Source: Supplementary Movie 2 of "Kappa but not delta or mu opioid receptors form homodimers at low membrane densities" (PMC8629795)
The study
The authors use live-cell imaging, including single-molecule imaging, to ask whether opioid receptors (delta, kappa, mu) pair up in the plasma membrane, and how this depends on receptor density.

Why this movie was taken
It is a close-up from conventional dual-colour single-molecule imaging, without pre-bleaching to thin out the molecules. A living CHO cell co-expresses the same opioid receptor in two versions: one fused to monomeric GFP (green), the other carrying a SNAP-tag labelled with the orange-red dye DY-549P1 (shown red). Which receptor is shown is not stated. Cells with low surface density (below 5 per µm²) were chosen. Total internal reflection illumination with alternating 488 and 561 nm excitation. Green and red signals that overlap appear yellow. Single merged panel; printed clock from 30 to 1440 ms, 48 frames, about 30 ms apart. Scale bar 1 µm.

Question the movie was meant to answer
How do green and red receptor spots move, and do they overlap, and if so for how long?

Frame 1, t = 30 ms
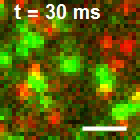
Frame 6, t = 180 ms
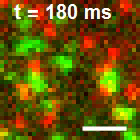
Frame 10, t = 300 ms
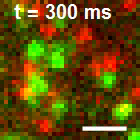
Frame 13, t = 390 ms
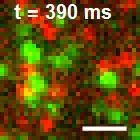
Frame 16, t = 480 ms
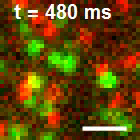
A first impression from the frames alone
A freely moving, unpartnered receptor arrests and stays trapped for over a second. In the frames this DY-549P1 receptor covers roughly 0.4 µm, mostly in one direction, between 30 and 150-180 ms. From about 200 ms to the end, what looks like the same spot stays within an area roughly 0.35 µm across. If the early pace had continued as free diffusion, it should have moved about 1 µm or more. No mGFP receptor overlaps it, so arrest does not need a visible partner of the other label. The notes recorded only the fast phase. Temporary confinement of membrane receptors is known from other work. The cause here (cytoskeletal corral, coated pit, scaffold, or an unlabelled or same-label partner) is inference. Because the receptor moved first, dye stuck to the glass from the start cannot explain it.

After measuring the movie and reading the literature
Receptor's apparent arrest is not shown
In one track, a labelled opioid receptor moves about 0.4 µm in its first 0.12 seconds and then lingers, but the path fits one ordinary diffusion rate, so the movie does not show that it was caught and held.

This report concerns one track in one cell. Two useful tests were not run: a model of a directed run followed by diffusion, and a step-order permutation. The cause of any slowing cannot be tested from these files.

The first reader saw a red-labelled opioid receptor move quickly for about 150 ms and then stay in a small area for over a second, and read this as trapping.

The movement is real. Fitted positions put the spot 0.42 µm away after four steps, nearly in a straight line, then within 0.32 x 0.42 µm to the end. It appears to be one molecule across the change: signal at the arrival site rises as signal at the start site fades, and brightness is unchanged (181 against 178). No green receptor overlaps it. Steady neighbours rule out drift as the cause. Identity is less certain around frames 25-30, when another red spot comes close.

Trapping is not supported. In the late phase squared displacement rises sixfold from lag 1 to lag 15. The centre shifts 121 nm and positions reach 217 nm from the mean, beyond the authors' 125 nm limit for immobility. One diffusion coefficient, 0.049 µm²/s, accounts for the track, and a two-speed model is no better than simulated free diffusion often gives (p = 0.23). The value lies within the paper's 0.065 +/- 0.021 µm²/s. The same test catches a strong simulated arrest 93-100% of the time.

Several results lean the other way. The test catches a fourfold slowing only 37% of the time. The late curve is flat from lag 15 to 20, as a bounded region would give, although a confining model fitted no better. A jump this large arises in 4.6% of simulated tracks at the fitted speed, and a late range this small in 9%. With timing and direction left open, a jump plus a long quiet spell arises in roughly 1% per track, before allowing for choice among tracks. Mild slowing therefore remains open.

By a loose rule, jump-then-linger tracks occur in 3 of 36 tracks in Movie 4 and in 3 of 45 in Movie 7, a control that is not an opioid receptor, near the 2-8% simulated. The close-ups give more, 2 of 6 and 1 of 2.

The paper reports immobile fractions and diffusion coefficients and warns that short tracks look immobile more often. Switching between free and confined motion within a mu opioid receptor track is already published. Nothing new remains, and interest is low.

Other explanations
1. Genuine but modest slowing (about fourfold, 0.12 to 0.03 µm²/s), such as entry into a loose corral: about 24%. For: the best-fit change has this size, the early steps run in one direction, and the late MSD levels off at long lags. Against: p = 0.23. Not excluded: power for this size is only 37%.

2. True arrest at a fixed site: about 3%. Against: late MSD rises sixfold to lag 15, the centre shifts 121 nm, positions reach 217 nm from the mean (authors' immobility radius 125 nm), and a strong change would have been detected. For: the flat MSD beyond lag 15, which fits a region about 0.4 µm wide better than a fixed site.

3. Identity swap: about 2% as a cause of the apparent stop. Against: continuous positions, equal amplitude, complementary signals at start and arrival sites. A later swap around frames 25-30 is less well excluded.

4. Stage drift: excluded as the cause by steady spots.

A same-label or unlabelled partner is untestable here; unchanged amplitude gives no sign of a second labelled molecule.

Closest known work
Nearest: PMC6514008 (opened), quantum-dot tracking of mu opioid receptors. Same: mobile and immobile states in basal conditions, and single tracks split into free and confined parts. Differs: tracks of at least 3 s, formal segmentation, agonist tests. Nothing is left as new here.

PMC7125027 (opened): single mu receptors in CHO cells by TIRF; 22% immobile, 34% sub-diffusive, transient trapping proposed. Differs: whole-track classes with ligand labels.

PMC11386433 (opened): delta receptor, 9% immobile, 34% sub-diffusive, with a table for all three receptors. Differs: no within-track change point in the passages read.

PMC6120469 (search abstract only): nanoscale lateral dynamics of kappa and mu receptors.

PMC6226389 (search abstract only): hidden Markov method for free-to-confined switching.

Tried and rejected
A first automatic tracker jumped to the neighbouring red spot at frame 2 and was discarded. I then used per-frame detections chosen by eye for continuity, refitted with clock-text pixels masked; a few frames had seeds placed by hand. A first survey of other movies gave inflated likelihood ratios from pixel-locked positions and zero fitted noise and was replaced by Gaussian fits with a 20 nm noise floor. Even then, change points were commoner than the 4.5% expected by simulation. Slowing and speeding-up were about equal in total (21 against 19 in Movies 1, 4 and 7), but not in each movie: 7 against 2 in Movie 4, 12 against 10 in Movie 7, 2 against 7 in Movie 1. Matching showed that Movie 2 is a crop of Movie 1.

